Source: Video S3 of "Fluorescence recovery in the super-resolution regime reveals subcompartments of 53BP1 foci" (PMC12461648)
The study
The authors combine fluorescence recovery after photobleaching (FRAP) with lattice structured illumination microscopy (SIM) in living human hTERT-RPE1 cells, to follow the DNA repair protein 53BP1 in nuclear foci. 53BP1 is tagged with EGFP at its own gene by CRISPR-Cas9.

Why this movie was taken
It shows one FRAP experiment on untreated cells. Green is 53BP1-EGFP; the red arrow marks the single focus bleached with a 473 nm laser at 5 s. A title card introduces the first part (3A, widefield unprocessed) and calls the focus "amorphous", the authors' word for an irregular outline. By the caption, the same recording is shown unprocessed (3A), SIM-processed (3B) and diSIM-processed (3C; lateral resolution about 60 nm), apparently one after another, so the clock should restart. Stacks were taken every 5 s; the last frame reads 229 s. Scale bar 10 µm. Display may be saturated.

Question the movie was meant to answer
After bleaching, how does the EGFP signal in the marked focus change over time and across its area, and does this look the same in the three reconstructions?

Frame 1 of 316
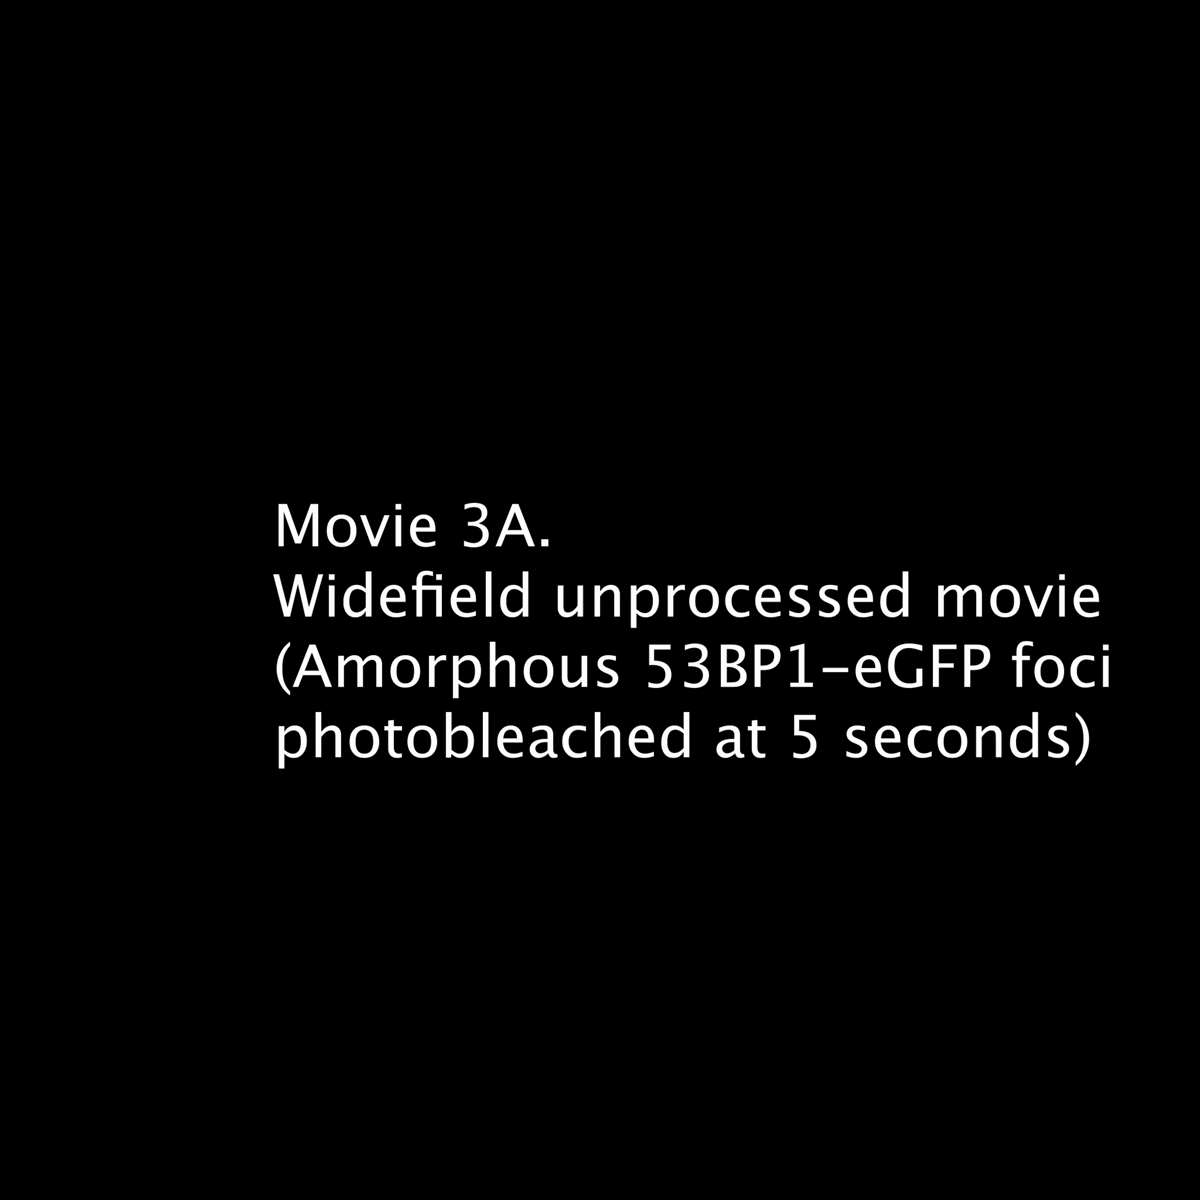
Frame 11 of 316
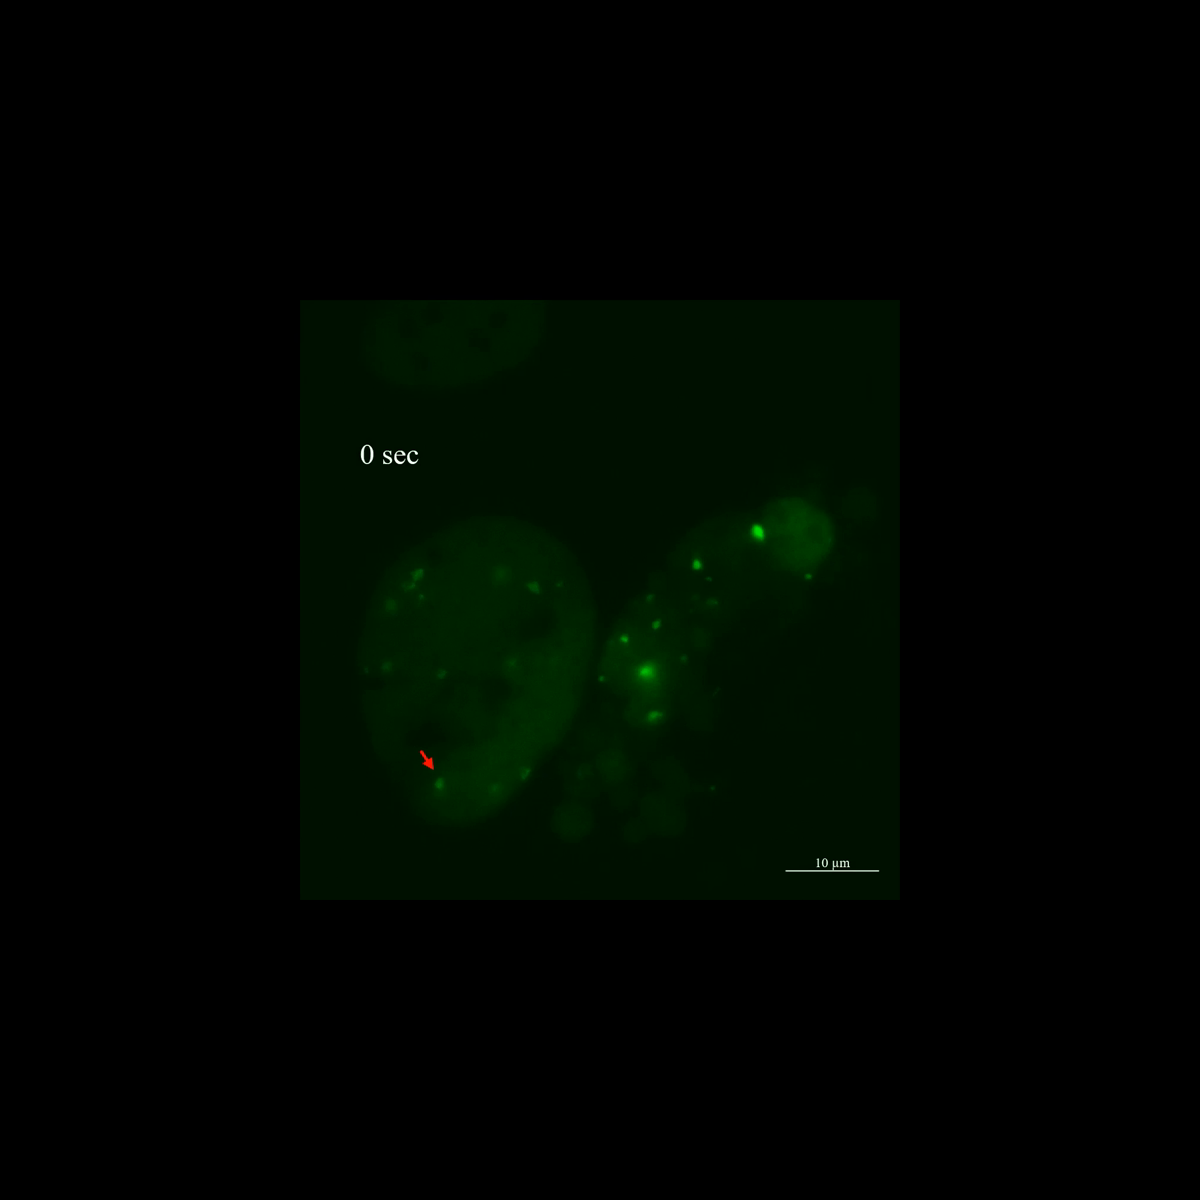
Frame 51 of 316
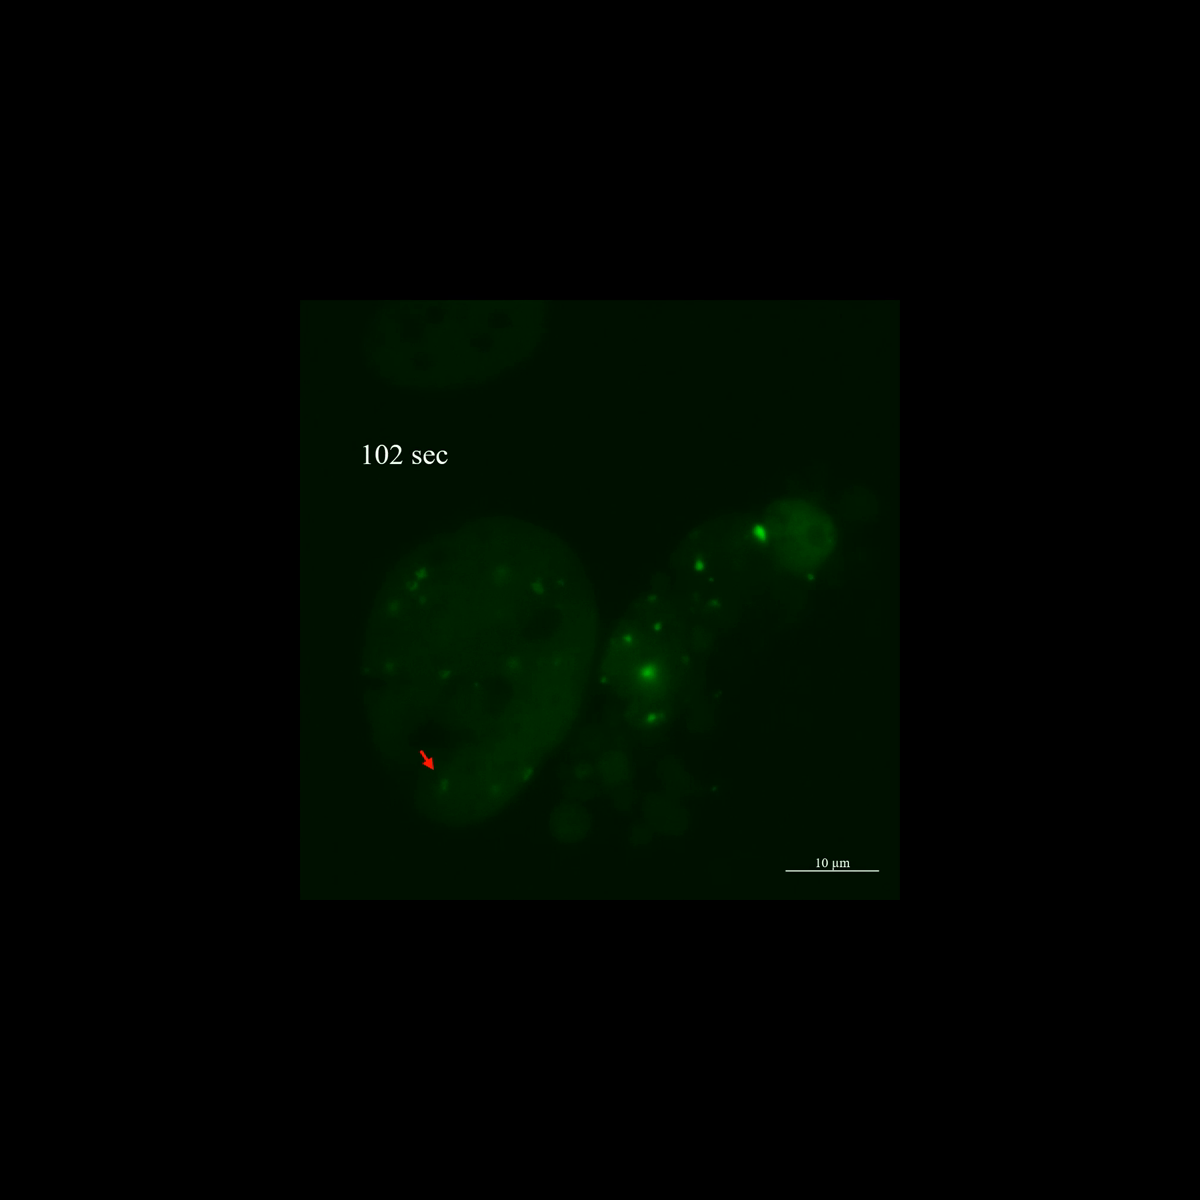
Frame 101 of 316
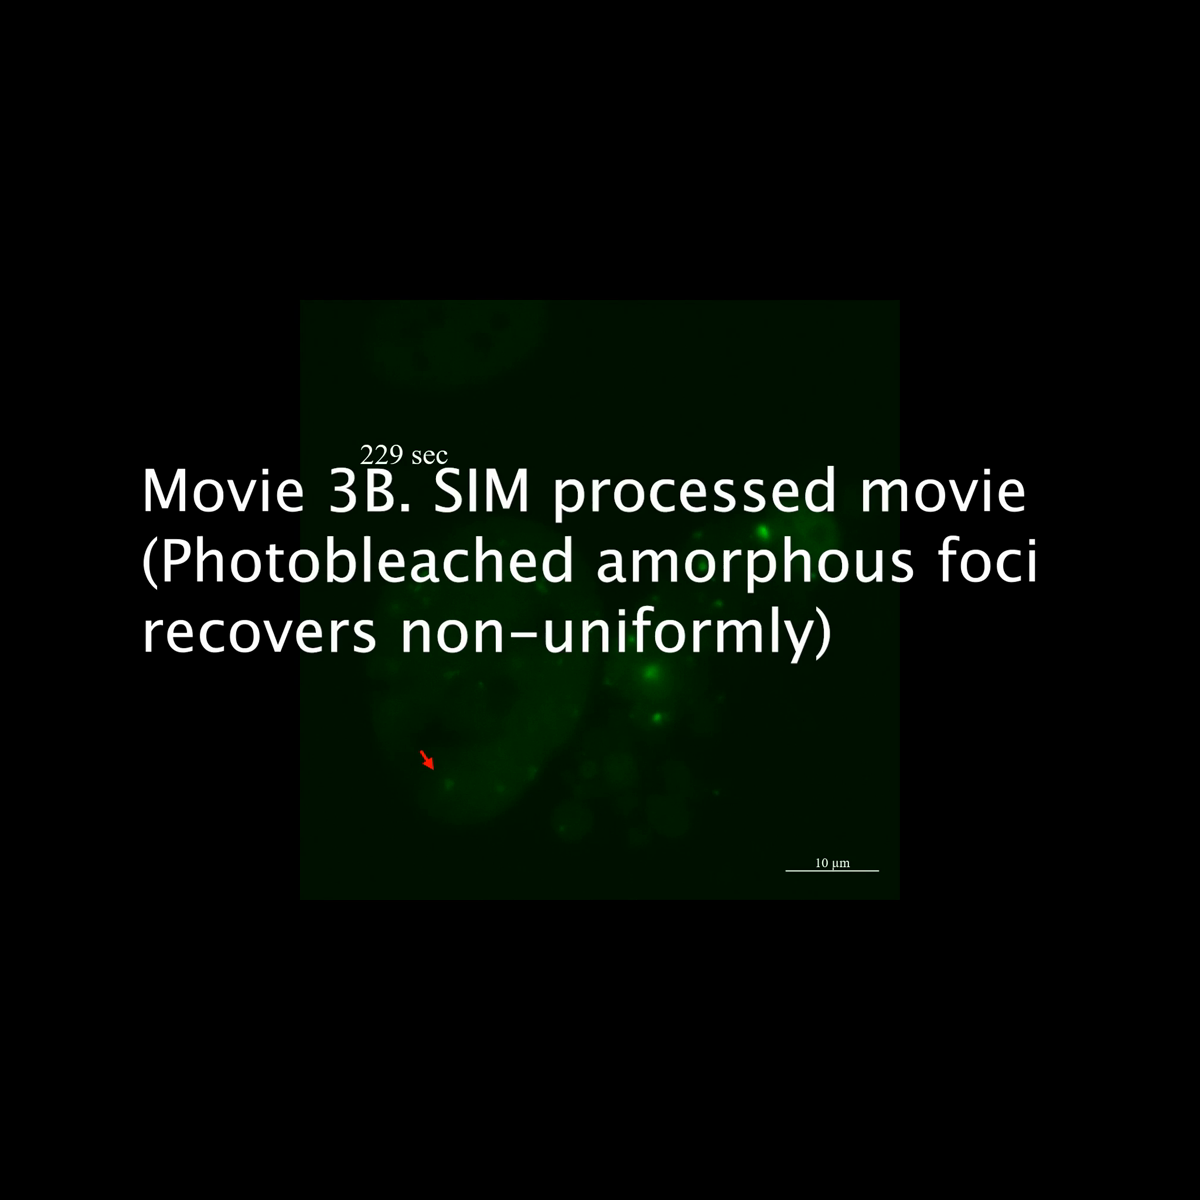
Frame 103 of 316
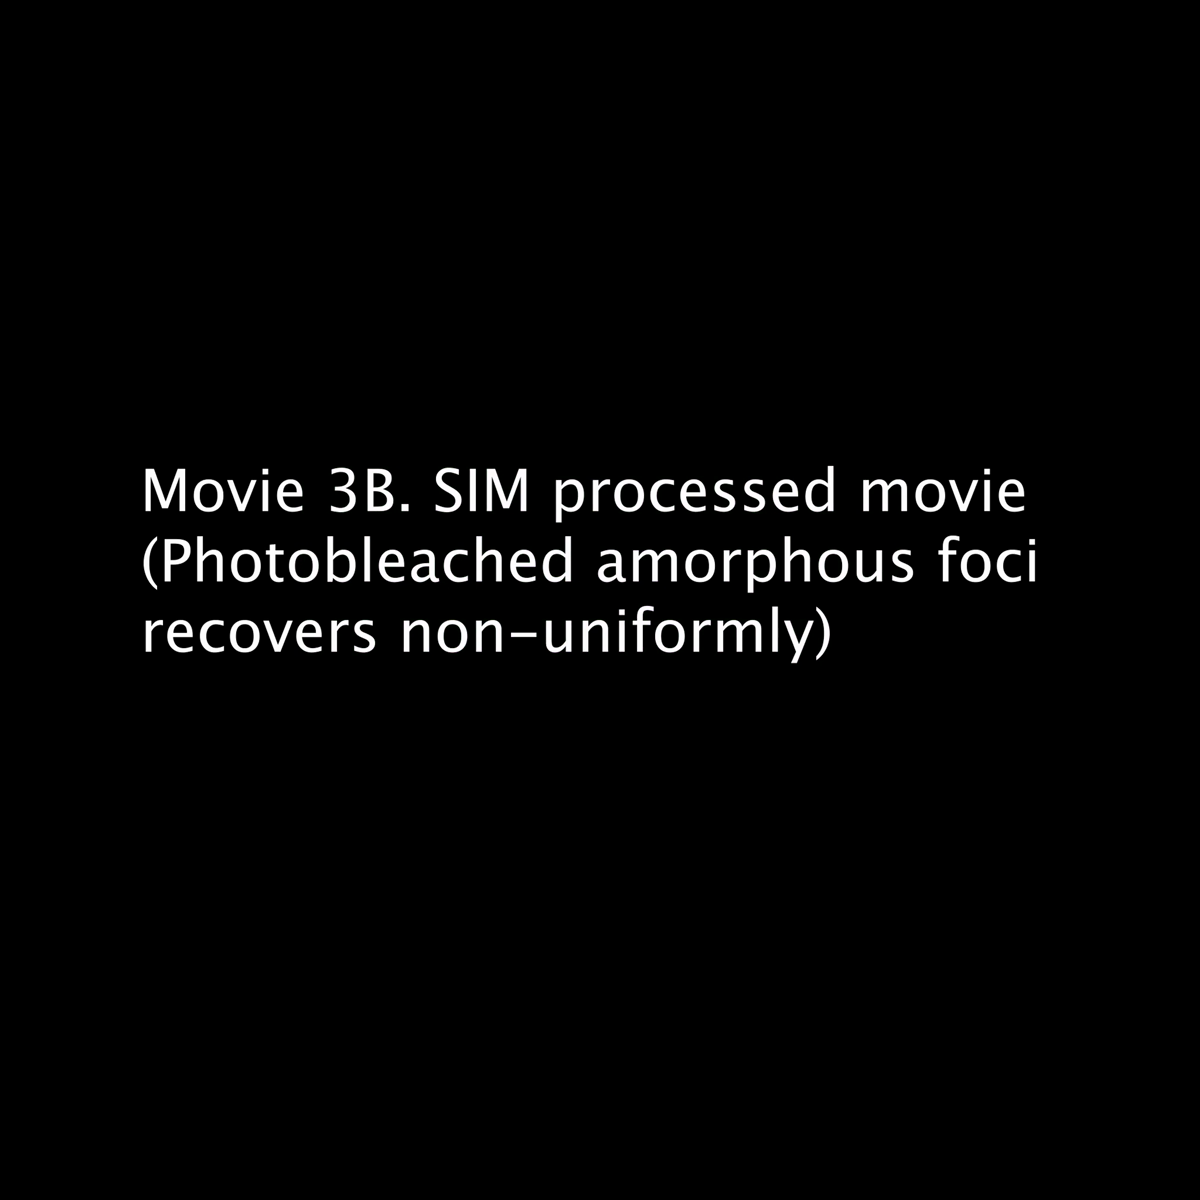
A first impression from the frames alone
The bleached 'free' 53BP1 pool refills over tens of seconds, too slowly for simple diffusion. The bleach also darkens the nucleoplasm around the focus to a little under half. In the notes' measurements this zone levels only at about 35-40 s, and the pole is visibly darker at 15 s than at 41 s. A freely diffusing protein would be expected to cross 1-2 µm in about a second (order-of-magnitude inference). Slow refilling suggests that much of the diffuse pool binds chromatin briefly, perhaps through H4K20me2 and 53BP1 self-association, or sits in large slow complexes. If so, part of the focus recovery reports supply through a sticky nucleoplasm rather than unbinding inside the focus. Alternatives are a bleach zone much wider than it looks, restricted exchange at the nuclear pole, or an out-of-focus contribution.

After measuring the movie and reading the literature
Diffuse 53BP1 spreads slowly through the nucleus
After a laser pulse bleaches one DNA-repair spot, the haze of 53BP1 protein around it takes tens of seconds to even out, roughly ten times slower than a freely moving tag would in the two cells where this could be fitted; why it is slow was not tested.

Not testable here: the cause. No movie shows an inert protein, a 53BP1 mutant, or a bleach away from a focus, and sampling is 5 s. One of three cells also resisted the diffusion fit.

53BP1 gathers in foci at broken DNA, but much of it forms a dim haze. The authors bleach one focus and time its return. The first reader noticed that the haze is bleached too and returns slowly. That is correct, and the ring refills slowly in 3 of 3 FRAP cells.

Here the zone 1-2 µm from the focus falls to 0.41 and climbs to about 0.77 at 40 s, time constant 10 s. It levels below 1, while zones 3-6 µm away, bleached less, become darker. Rings around 27 unbleached peaks in the same nucleus stay at 0.99-1.00, so correction is not making the signal. The shortage is spreading. It is not fully conserved: about a third is gone by 26 s and nearly half by 76 s, so some fluorophore or out-of-focus recovery may contribute.

I let the measured 5 s hole spread inside the nuclear outline. The best effective diffusion coefficient is 0.35-0.5 µm²/s here and 0.25-0.35 in Video S5, little changed by background, halo exclusion, a start at 10 s or display gamma. A nuclear-targeted tag moves at 3.9 µm²/s by single-molecule tracking; it would bring the ring to 0.82 by 10 s, against 0.62 seen. Wide bleaching and a confined pole matter but do not suffice. Against: in S3A the model runs ahead after 40 s, and in Video S4 the fit fails beside a saturated edge focus.

Brief chromatin binding is the likeliest cause, by inference only. Tracking of Halo-53BP1 found a bound state at 0.099 µm²/s and a 2.4 s half-life on chromatin (PMC10319438). The movies cannot separate binding from large complexes, nor name H4K20me2.

A practical point follows, with limits. The paper reports focus recovery and describes no subtraction of local haze; its FRAP figures and supplements do not plot the surroundings. Haze is 54% and 45% of the focus signal at 36 s in two amorphous cells, 15% in one compact cell. Yet the haze-subtracted compact focus is still slower (39 s against 20 and 24 s), so haze does not explain that difference. Foci also recover more slowly than their surroundings, so supply is not everything.

What is new is an effective coefficient from two cells; transient binding of nuclear 53BP1 is known.

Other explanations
1. Bleach zone simply wider than it looks. For: it is wide (0.69 at 2.2-3.2 µm, 0.83 at 3.2-4.5 µm). Against: the simulation starts from the measured hole and still needs D about ten times below 3.9. Explains part; 10% as sole cause.
2. Restricted geometry at the pole. For: S3A is at a pole, and a small compartment helps explain the level below 1. Against: the edge is in the model, and S5A, at a notch, gives a similar D. Internal chromatin barriers are not modelled. 10%.
3. Out-of-focus light or focus halo. For: widefield. Against: halo gone by about 1.5 µm in S3A and S5A; excluding it gives D 0.35 and 0.25. May matter in S4A. 5%.
4. EGFP returning from a dark state. For: the S3A deficit falls from 3.3 to 2.2% by 26 s, and from 4.7 to about 3% late in S5A. Against: in S5A it does not fall at first (4.7, 4.9, 5.1%), and outer zones darken. 10% as main cause; a contribution is not excluded.
5. Compression or display scaling. For: blocks in frames 13-14. Against: starting at 10 s gives D 0.3 in both cells; gamma 0.6-1.6 keeps D at or below 0.5. 3%.
6. Large slow complexes rather than binding. Not separable here; size alone would need a very large complex (Stokes-Einstein inference). 20%.

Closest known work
Nearest: PMC10319438 (opened, passages): single-molecule tracking of endogenously tagged Halo-53BP1 in U2OS. Same: 53BP1 binds chromatin transiently (D_bound 0.099 µm²/s, half-life 2.4 s). Its local chromatin scanning proposal is for MDC1 and RIF1. Differs: no nucleoplasmic FRAP; I did not find 53BP1's own D_free or F_bound in the passages read. Left as new: only a micron-scale effective D for diffuse endogenous 53BP1, from two RPE1 cells.
PMC7666136 (opened, passages): fluctuation spectroscopy of eGFP-53BP1 in DIvA cells; nucleoplasmic dimers and a few oligomers; transit onto breaks detected to about 560 nm, not at about 1 µm. No micron-scale refill.
PMC2660426 (opened, passages): inert EGFP tetramer in nuclei averages 20 µm²/s by FCS. A size reference.
PMC4364828 (not opened, abstract only): 53BP1 binds lamin A/C in undamaged cells; another possible cause of slowing.

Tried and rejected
A free protein with D=3.9 or 10 in the same geometry: far too fast in S3A and S5A. Two-component model: no meaningful gain. Simulated 0.5 s pulses on a 1 µm spot: depth depends on unknown laser profile and delay, not used. S4A fit not trusted (best D 0.02-0.05): saturated focus at the nuclear edge, ring stuck at 0.57 although a well-mixed nucleus would give about 0.91; refitting with 2 µm excluded was numerically unstable. First focus location was wrong, corrected to (785, 439) in a check. Literature searches found no published FRAP coefficient for nucleoplasmic 53BP1; open-access abstracts only.

